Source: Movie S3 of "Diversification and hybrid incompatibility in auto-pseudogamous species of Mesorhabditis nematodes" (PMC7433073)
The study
The authors collect Mesorhabditis strains from soil and rotting plants, compare their reproduction and male morphology, and cross strains to look for species barriers. Earlier work on M. belari showed that sperm activates all eggs; in most eggs the sperm DNA is not used (gynogenesis, giving females), and in a few it is used (amphimixis, giving males).

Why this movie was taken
It is one of the wild-type recordings made after fertilization in species with few males, to learn how their embryos develop. It shows one embryo of M. simplex, strain JU2864, from a within-strain mating, not a hybrid. Single panel, time-lapse DIC (transmitted light, grey); there is no fluorescent marker. The clock printed at top left runs from 0 to 3440 s, with distinct images about 10 s apart (worked out from the clock and frame count). No scale bar is visible in the frames supplied.

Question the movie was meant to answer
What happens inside the embryo after fertilization in this species, and which parental pronuclei, maternal, paternal or both, can be seen?

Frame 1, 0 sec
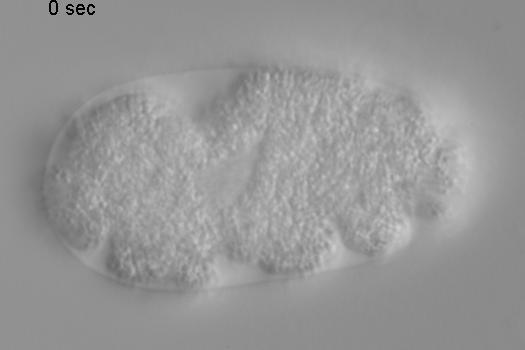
This is a one-cell *Mesorhabditis simplex* embryo inside its eggshell, with its cytoplasm full of yolk and lipid granules that give the DIC texture. Nuclei exclude these granules, so a pronucleus should appear as a smooth, round clearing.

In nematodes such as *C. elegans*, sperm entry triggers completion of female meiosis, eggshell formation and actomyosin contractions of the cortex. The maternal and paternal pronuclei then form and meet, and sperm-derived centrosomes build the first spindle. In *M. belari*, sperm activates every egg, but most embryos do not use its DNA. Counting pronuclei here therefore tests whether *M. simplex* does the same, although DIC alone cannot show whether unused sperm chromatin remains condensed.

The embryo is already activated and its cortex is probably contracting strongly: deep indentations and rounded lobes pull the surface away from the shell, leaving clear fluid-filled spaces. These look like ruffling or pseudocleavage rather than cytokinesis, because they are multiple and irregular, but one frame cannot show movement. No round pronucleus is identifiable. A granule-poor, elongated zone lies deep to the largest indentation; it could be an infolding of the surface or organelle-free cytoplasm, so I would not call it a nucleus yet. Neither parental genome can be assigned, and the anterior–posterior axis is still unclear.

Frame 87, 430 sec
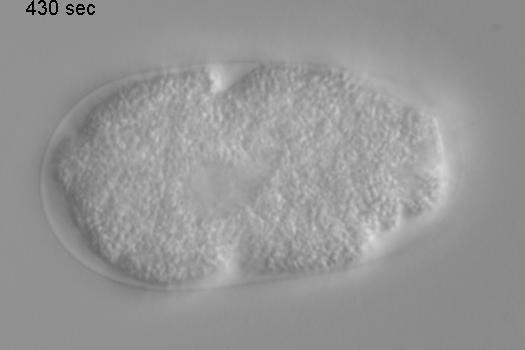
The one-cell embryo's cortex is actively contracting, probably through actomyosin pulling on the membrane. Surface lobes form, merge and disappear within about a minute or two, confirming the ruffling inferred earlier. The contractions then calm: by 430 s most of the outline is smoother, leaving two opposing notches at mid-embryo and small ruffles at one end. The large notch has become shallower and no partition has formed, which fits pseudocleavage better than cytokinesis.

Ruffling moves around all of the cortex, so it does not yet reveal which end is anterior.

The central granule-poor zone persists even as the notch above it retreats, making a simple surface infolding less likely. It is now rounder, with an extension to one side, and could be a forming pronucleus or organelle-free cytoplasm. From about 340 s a second, smaller granule-poor patch lies just under the cortex at the ruffled end. Its outline changes with the folds and it has no nuclear border, so it may be only folded, granule-free cortex. It still deserves watching, because in another *M. simplex* embryo, one that uses its sperm DNA, the paternal pronucleus sits against one pole. Neither parental genome can be assigned yet.

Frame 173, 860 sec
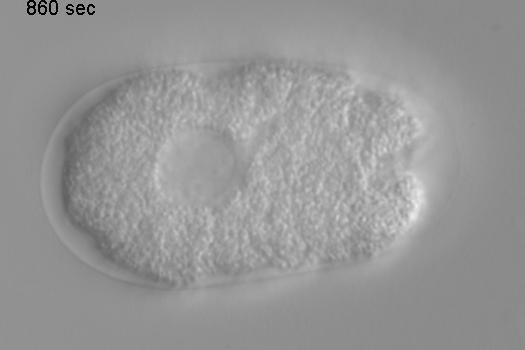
The embryo has assembled one large pronucleus, which settles the identity of the central granule-poor zone. Its rounded part sharpens by about 580 s and swells into a smooth sphere by 860 s, excluding yolk granules. This growth probably reflects chromatin decondensation and nuclear import, with DNA replication possible but not visible in DIC.

No second pronucleus forms. The patch at the ruffled pole lasts until about 560 s and reappears at 690–750 s, but it changes shape with the surface folds and never rounds up or swells. In another *M. simplex* embryo, one that uses its sperm DNA, the paternal pronucleus is a clear, enlarging sphere at that pole. In *M. belari*, unused sperm DNA stays condensed [PMC10456839], so the pronucleus here is probably maternal; condensed sperm chromatin at the pole would not be resolved.

A granule-poor wedge stays attached to the pronucleus on the side facing the ruffled end. It may be organelle-poor cytoplasm left from female meiosis, or a microtubule-rich region; no aster is resolved.

The cortex remains contractile: the mid-embryo notches largely relax, supporting pseudocleavage, while the ruffled end folds inward again. The pronucleus lies in the half away from that end. In *C. elegans* the maternal pronucleus starts at the future anterior [PMC5838244], so the ruffled end may be posterior, but the axis is not settled.

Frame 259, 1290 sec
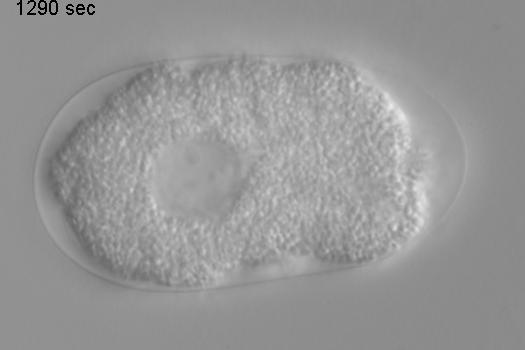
The single visible pronucleus is maturing while its envelope stays intact. It enlarges only modestly now, but from about 1100–1140 s several small bodies appear in its once-uniform interior and remain at 1290 s. They are probably nucleoli or other nuclear bodies, because they are few, rounded and separate and the rest of the interior stays smooth; condensing chromosomes cannot be excluded without a DNA marker. Mitosis has not visibly begun.

The pronucleus hardly migrates along the egg. Its granule-poor wedge is sharpest at about 930–1000 s, then shrinks, leaving a flattened nuclear face toward mid-embryo. Its cause is not visible.

No second pronucleus meets it, which still favours a lone maternal one. A faint, borderless smoother patch in the opposite half around 1200–1230 s could be an out-of-focus structure, but it never gains the round border of a pronucleus. In an *M. simplex* embryo that uses its sperm DNA, two distinct pronuclei are visible before they meet.

Transient contractions now indent both ends and the sides without dividing the cell, so cortical polarity is not yet evident.

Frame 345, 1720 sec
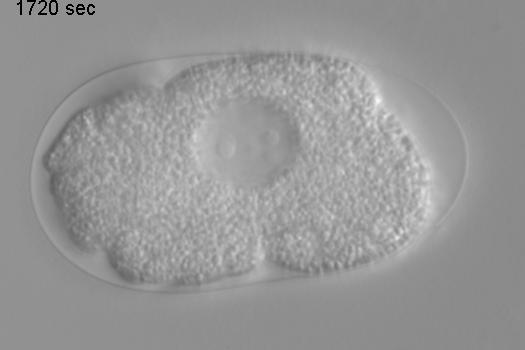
The pronucleus is now moving into mid-embryo, still alone and with its envelope intact. Earlier it barely migrated, but it advances from about 1440 s, going from about 40% to about 50% of the egg's length, and ends off to one side. In *C. elegans* the maternal pronucleus travels like this toward the sperm-derived asters in the posterior half [PMC5838244], so the end it is heading for may be posterior. No aster is resolved here, and cytoplasmic flow driven by cortical contraction could contribute.

The pronucleus enlarges somewhat, so nuclear import probably continues. Its several small nuclear bodies give way to a few larger, round, rim-bounded ones, obvious from about 1500 s, which look like nucleoli or other nuclear bodies growing or coalescing. It is also about a quarter wider than the maternal pronucleus of an *M. simplex* embryo that uses its sperm DNA, or about twice the volume. That would fit an unreduced, diploid maternal genome, as in gynogenetic *M. belari* [PMC10456839], but two embryos are too few to prove it.

No second pronucleus joins it as it reaches the middle, which strengthens the single, probably maternal, pronucleus reading without excluding condensed sperm chromatin.

The cortex now pinches a narrow, deep furrow below the pronucleus, with an offset notch opposite. With the nucleus intact and no spindle visible, this still fits pseudocleavage.

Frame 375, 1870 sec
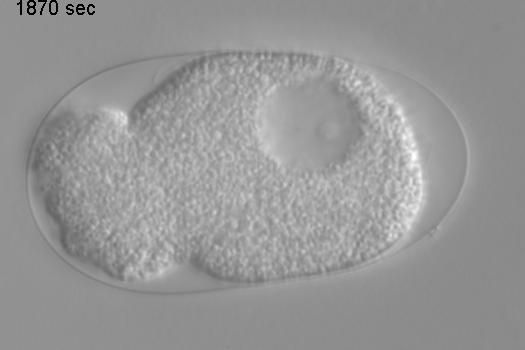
The embryo is probably polarizing: its cortex is separating into a smooth domain around the pronucleus and a contracting, folded domain at the opposite end. The furrow below the pronucleus travels toward the folded end until about 1840 s, crumpling the surface ahead into small lobes that merge, while the opposite notch also shifts that way and comes closer to facing it. A furrow that moves this far off-centre without dividing the cell is pseudocleavage.

The pronucleus moves the other way, through mid-embryo and into the smooth half, and about twice as fast as before. In *C. elegans*, cortical flow runs anteriorly while inner cytoplasm flows posteriorly, and the maternal pronucleus migrates toward posterior sperm centrosomes, speeding up as it approaches [PMC5838244]. By analogy the smooth end is probably posterior, although granule flow and asters are not resolved here.

No second pronucleus is visible there, although an *M. simplex* embryo that uses its sperm DNA shows one waiting in that half as the furrow moves away. This still fits a lone maternal pronucleus. Its envelope remains intact and its size barely changes; one nuclear body fades, possibly by leaving focus.

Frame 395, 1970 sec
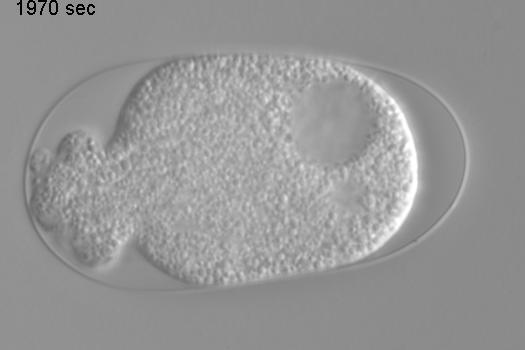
The embryo's polarization is advancing: the smooth, probably posterior, cortical domain expands as the pseudocleavage furrow keeps moving toward the opposite end. The folded domain is squeezed into a small, lobed cap behind a narrowing neck, probably because actomyosin is concentrating there. The cell does not divide.

The pronucleus edges closer to the posterior cortex with its envelope intact. Its rim-bounded body is sharp at 1900–1940 s, then fades as the focal plane changes, so neither this nor the nucleus's smaller outline at 1970 s need be a real loss.

Beside the pronucleus, granules align in faint radial lines by 1960 s, and a small granule-poor patch appears there at 1970 s. This is probably a microtubule aster around a sperm-derived centrosome, the first direct hint of what draws the pronucleus posteriorly. The refocusing may simply have revealed it. The patch lacks a clear nuclear border, but a small, out-of-focus paternal pronucleus remains possible, so the lone-maternal reading still needs testing.

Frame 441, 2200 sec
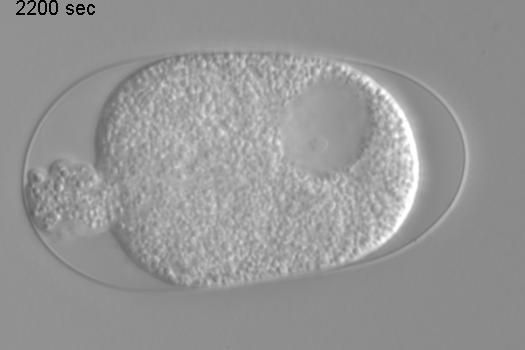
The embryo is carrying its anterior-directed contraction to an extreme: the folded cap is squeezed into a small bud, probably by concentrated actomyosin, and much of its cytoplasm seems to return to the main body. The lobes compact quickly until about 2080 s, then the bud shrinks more slowly as the main cell rounds out beside it. Granular cytoplasm still fills the neck at 2200 s and no nucleus enters the bud, so this remains pseudocleavage, not cytokinesis.

The pronucleus has largely stopped migrating. It stays posterior with an intact envelope and a rim-bounded nuclear body, so the cell has not entered mitosis.

The granule-poor patch ends up against the pronucleus by 2010–2040 s, then fades without rounding into a nucleus. This favours a centrosome and its aster over a paternal pronucleus. A pale extension on the mid-embryo side at 2080–2120 s might mark a second centrosome, but this is a guess. The lone, probably maternal, pronucleus reading is strengthened; condensed sperm chromatin remains undetectable here.

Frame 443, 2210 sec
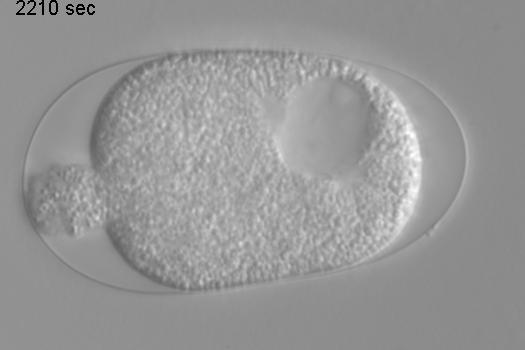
The embryo probably changes little in these 10 s, but a shift in focal plane shows a deeper or shallower slice that helps explain how its spindle may be prepared. The pronucleus now has granule-poor patches on two well-separated sides: a clear one facing mid-embryo and a fainter one along its lower edge, with granules loosely aligned around them. These are probably two asters around separated, sperm-derived centrosomes, which in *C. elegans* flank the pronuclei before building the spindle. The mid-embryo patch strengthens my earlier guess of a second centrosome, and the earlier fading of the first patch may simply have been loss of focus.

The rim-bounded nuclear body drops out of view and another faint body appears near the opposite edge, so neither is a real loss or gain. The pronuclear boundary stays smooth, so its envelope is probably intact. No second pronucleus appears in this plane either, further supporting a lone, probably maternal, one. The anterior bud remains attached.

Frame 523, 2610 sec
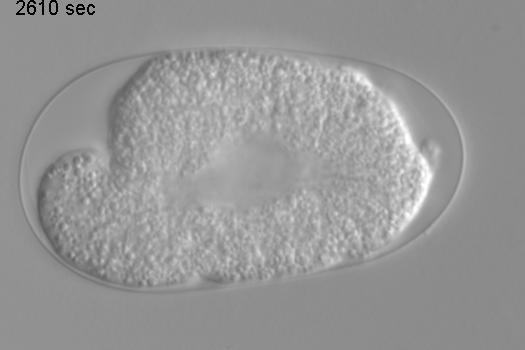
The embryo has entered its first mitosis with only one visible pronucleus. That pronucleus reverses course and drifts from the posterior to mid-embryo, while the clear patches flanking it come to lie along the long axis. This resembles *C. elegans* centration and rotation, where dynein pulls on astral microtubules, and it supports the two-aster reading.

A small nuclear body is still visible at 2410 s. By 2480–2540 s the round, sharp boundary gives way to a blurred, spindle-shaped clearing, so the envelope has probably broken down and a spindle is assembling. At 2610 s granules line up radially toward the posterior pole, but separated chromosomes are not resolved, so anaphase cannot be called.

No second pronucleus joined before breakdown, which is the strongest evidence yet for gynogenesis, although condensed sperm chromatin would be invisible.

Between 2540 and 2610 s the cortex contracts again: the anterior bud broadens and refills through a widened neck, and the posterior pole becomes angular with a small bleb. Astral pulling or renewed actomyosin tension could explain this; no cytokinesis is visible.

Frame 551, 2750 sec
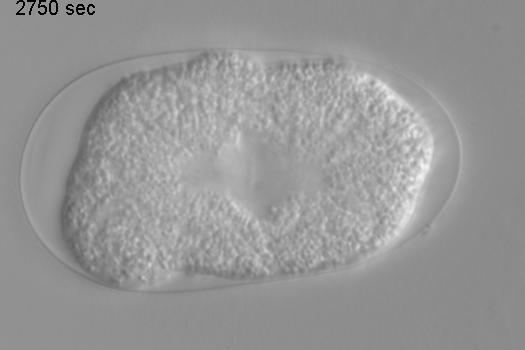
The embryo has built a bipolar mitotic spindle and is probably at metaphase. The blurred clearing left by the pronucleus resolves into a broad centre with an arm reaching toward each pole along the long axis, and granules line up radially around both ends. This fits two asters, probably around sperm-derived centrosomes. From about 2720 s a faint transverse line crosses the spindle's middle and persists at 2750 s, probably the aligned chromosomes edge-on. It is a single line, so anaphase is not yet evident, and DIC cannot show whether any paternal chromosomes are in it.

The cortex stays contractile during mitosis. The anterior lobe is squeezed small by 2680 s, swells again by 2720 s, and has merged into the cell body by 2750 s, confirming that it was never a separate cell. The posterior bleb is gone by 2660 s; that pole rounds, then becomes angular again with its apex shifting sideways. Astral pulling could contribute, but the spindle is not visibly rocking. New shallow folds near mid-embryo are not yet a cytokinetic furrow.

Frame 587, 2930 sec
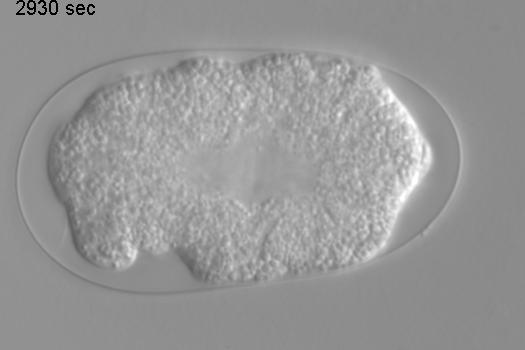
The embryo remains in metaphase while its cortex keeps contracting. The bipolar spindle stays near mid-embryo, and its faint transverse line, probably the aligned chromosomes, recurs and is still visible, though weakly, at 2930 s. It never clearly splits into two separating lines and the spindle region does not lengthen overall, so anaphase is not evident. Three to four minutes with an aligned plate is probably this species' normal pace rather than an arrest. About seven minutes have passed since the envelope broke down, and an *M. simplex* embryo that uses its sperm DNA also takes about eight minutes from breakdown to spindle elongation.

Actomyosin probably drives the rapid reshaping. An anterior lobe bulges at 2780 s, a lateral cleft near mid-embryo at 2800–2820 s largely relaxes by 2840 s, and another forms nearer the anterior by 2870 s. The posterior cortex also folds deeply at 2890–2900 s, then becomes angular, so contraction is no longer mainly anterior. Because these clefts move and reverse while chromosomes still seem aligned, they are not cytokinesis. No evidence of paternal chromosomes emerges, though DIC could not distinguish them within the plate.

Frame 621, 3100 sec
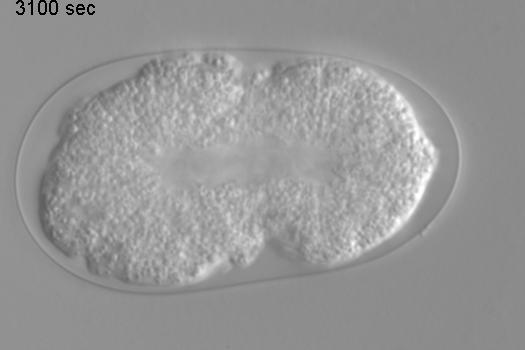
The embryo has probably gone through anaphase and begun its first cytokinesis. The single line across the spindle broadens into several faint ones at about 2950 s, and the spindle region begins to stretch along the long axis by 2960 s. It becomes a narrow band about a third longer by about 3050 s, then changes little to 3100 s. This suggests chromosomes are separating from about 2950 s, though DIC does not cleanly resolve two sets. Granules radiate strongly from the anterior pole at 3020–3070 s, consistent with a large microtubule aster growing as the spindle elongates.

The last anterior cleft relaxes by 2980 s and the cell briefly rounds. Shallow opposing indentations then appear near mid-embryo by 3070 s and deepen markedly by 3100 s. Unlike the earlier wandering clefts, they flank the elongated spindle's middle, so they are probably the cytokinetic furrow, an actomyosin ring positioned by spindle signals. It lies slightly posterior, hinting at a larger anterior daughter, but the cytoplasm is still continuous.

The posterior pole blebs, then becomes pointed. No second nucleus adds evidence for paternal DNA.

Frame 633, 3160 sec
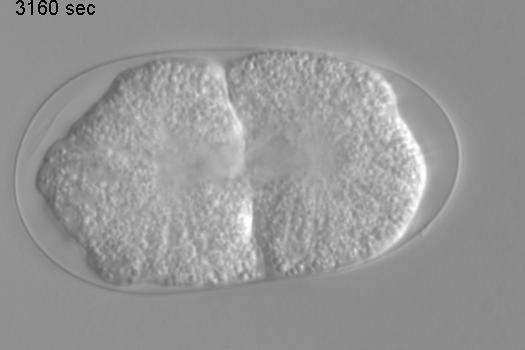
The embryo is completing its first cytokinesis, turning one cell into two daughters pressed together along a shared border. The opposing furrows deepen from 3100 to 3130 s, absorbing the small surface lobes beside them. They close quickly, and by 3150–3160 s a border crosses the whole cell through the middle of the elongated spindle region. This confirms that the furrow was the true cytokinetic one, probably an actomyosin ring placed by spindle signals. The border is faintest at the spindle remnant, so a narrow cytoplasmic bridge could remain.

Each daughter inherits a granule-poor centre with granules aligned radially around it. The array in the posterior daughter becomes especially clear, consistent with large telophase asters. No rounded nucleus has visibly re-formed in either cell.

The anterior daughter looks slightly larger in this plane, by roughly a tenth in outline area. That direction fits other rhabditid nematodes, in which the first division is unequal [PMC5794175], but one optical slice of a contracting cell cannot give true volumes. Their cortices still contract: the anterior end becomes pointed as the posterior tip blunts.

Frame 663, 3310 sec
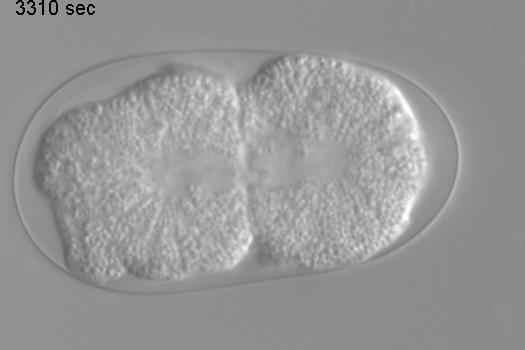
The embryo is now a stable two-cell stage, and both daughters are probably leaving mitosis. The border between them persists and straightens, so cytokinesis has not reversed. It remains faint where the spindle remnant crosses it, so a midbody or narrow bridge could still be there.

Each daughter keeps a granule-poor zone beside the border. From about 3260 s the posterior cell's zone looks two-part, with a rounder patch near the border and another deeper in the cell. These may be a re-forming nucleus and the centrosome region, but neither has a sharp envelope. The radial granule array becomes clearest in the anterior daughter at 3240–3260 s and fades in the posterior one, which could reflect aster timing or focal plane.

The cortices now behave differently: the posterior daughter rounds up, while the anterior one pushes out small lobes near its tip and beside the border by 3240 s, then partly reabsorbs them. Actomyosin inherited unequally from the polarized zygote could explain this. Nothing new bears on paternal DNA.

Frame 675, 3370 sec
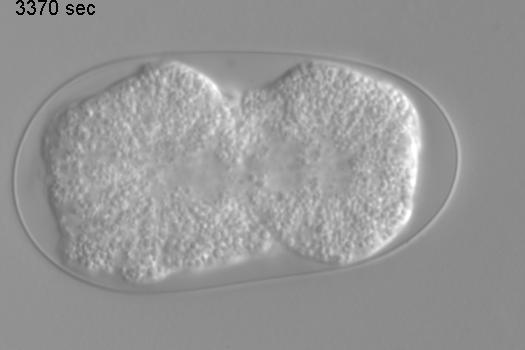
The two daughters are remodelling their contact as they probably move from telophase into interphase. The border, straight and sharp at 3310 s, blurs and tilts from about 3340 s, with its lower end shifting toward the posterior cell while the notches at its edges widen. The interface has probably turned oblique to the focal plane as the cortices contract. Partial furrow regression would also blur it, so "stable" was too strong in my last note, but the two cell outlines remain distinct.

Radial granule alignment fades in both cells, consistent with shrinking telophase asters, though focus could contribute. The anterior granule-poor zone becomes more compact and rounder, and granules increasingly separate the posterior zone's two patches. The patches nearest the border may be re-forming nuclei, but none has a sharp envelope.

Contractility now affects both cells: the posterior cell's far end flattens and draws back from the shell, while the anterior tip blunts. Nothing new bears on paternal DNA.

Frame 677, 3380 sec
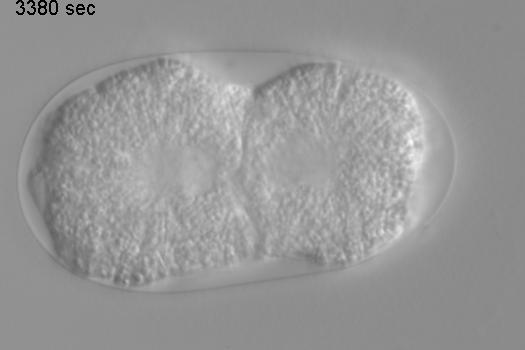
The two daughters are fully outlined cells, and the jump in focal plane over these 10 s reveals this rather than any large biological change. In this slice a sharp border runs between them from notch to notch, bending where it passes the spindle remnant. Furrow regression, which I raised in the last note, is therefore unlikely, although a narrow midbody bridge could still be hidden at the bend.

Each daughter is probably rebuilding one nucleus. The anterior cell has a rounded smooth patch near the border, with a more diffuse clearing on its far side that may surround the centrosome. The posterior cell's two patches now appear as one broad oval clearing. Neither has a crisp envelope. Granules again line up radially around both clearings, so asters persist and their earlier fading was at least partly focus.

A short crease cuts into the posterior cell's lateral cortex, probably a contractile fold that may have been present outside the previous plane. Nothing new bears on paternal DNA.

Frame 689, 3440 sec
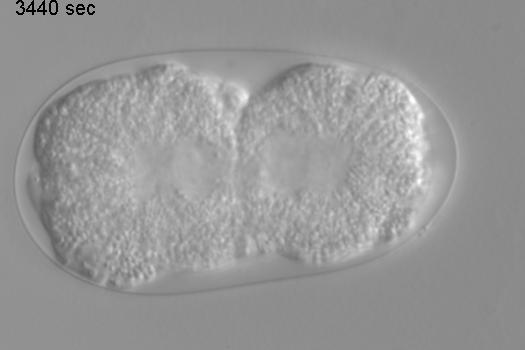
Both daughters are re-forming their nuclei, probably as envelopes close around the separated chromosomes and nuclear import begins. In the anterior cell, the smooth patch near the border becomes a rounder, granule-free body. In the posterior cell, the broad clearing resolves again by 3430–3440 s into a round body near the border and a second clear region farther away. These are probably the nucleus and its centrosome region, and granules remain aligned radially around both cells' clearings. The fainter nuclear outlines are not yet crisp envelopes.

The border's bend at the spindle remnant straightens, although its lower part is indistinct. The posterior crease relaxes within about 20 s, while the anterior cell rounds a small bleb into the notch, so both cortices remain contractile.

I see one nucleus per daughter and no extra micronucleus. The recording therefore ends most consistent with gynogenesis: one visible, probably maternal, pronucleus entered mitosis and no paternal one was seen. DIC cannot exclude hidden sperm chromatin or measure ploidy.

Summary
After fertilization, this *M. simplex* zygote coordinates a contractile cortex, a growing pronucleus and, probably, two centrosomes to make its first division. From 0 to 430 s, the cortex ruffles deeply. One pronucleus then becomes recognizable, swelling into a smooth sphere by 860 s; its internal bodies become fewer and larger by about 1500 s.

From about 1440 s the pronucleus moves along the egg, and faster after 1720 s as the pseudocleavage furrow travels the other way, suggesting polarization by actomyosin flow. The anterior is squeezed into a temporary bud by 2200 s. Granule-poor patches flank the pronucleus at 2210 s, probably marking two asters, and it then returns to mid-embryo.

The nuclear envelope probably breaks down at 2480–2540 s. A spindle is evident by 2750 s, begins to elongate at about 2950–2960 s and is bisected by the cytokinetic furrow by 3160 s. By 3440 s, two daughters each appear to be rebuilding one nucleus.

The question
The movie answers this largely. Only one pronucleus is visible, clearly at 860–2410 s (for example 1720 s), and no second one joins it before the spindle forms at 2540–2750 s. The comparison is an *M. simplex* embryo from the same study that uses its sperm DNA: there a round paternal pronucleus swells at the posterior pole and meets the maternal one in the posterior half. Here that pole shows only a shapeless granule-poor patch (about 340–750 s, intermittently) that never becomes a nucleus. The lone pronucleus also has about twice the volume of the other embryo's maternal one, as an unreduced diploid genome might; in *M. belari*, gynogenetic oocytes are diploid and the sperm DNA stays condensed [PMC10456839]. Gynogenesis with a maternal pronucleus is therefore the best interpretation. The small clear patches at 1970 and 2210 s look more like asters than a paternal pronucleus.

The movie does not show fertilization, meiosis or parental DNA labels. Unlabelled DIC cannot prove the pronucleus's origin or detect condensed sperm chromatin, and a pronucleus that stayed outside the focal plane is unlikely but not excluded.

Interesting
1. The one-cell embryo makes an anterior bud (about 1970–2750 s), refills it and absorbs it, and its cortex contracts through metaphase. The amphimictic *M. simplex* embryo and a gynogenetic *M. belari* embryo from the study make similar buds, so budding does not depend on whether sperm DNA is used. Strong anterior actomyosin is the likely cause, though mounting could contribute in all three. Test: image myosin and F-actin, inhibit myosin, and compare unmounted embryos.

2. A lone pronucleus moves posteriorly, then returns flanked by two probable asters. It follows much the same route as the maternal pronucleus in the amphimictic embryo, so sperm may supply working centrosomes even when its DNA is unused. I am moderately confident of the asters but not of their origin. Test: stain tubulin, centrioles and DNA from sperm entry onward, and track labelled sperm centrioles.

3. The single pronucleus is unusually large. If its size follows its DNA content, live DIC could predict which embryos are gynogenetic before the first division. Confidence is low from one embryo of each kind. Test: measure pronuclear volumes in 3D in many embryos, stain DNA to count chromosomes, and raise each embryo to see whether it becomes female.

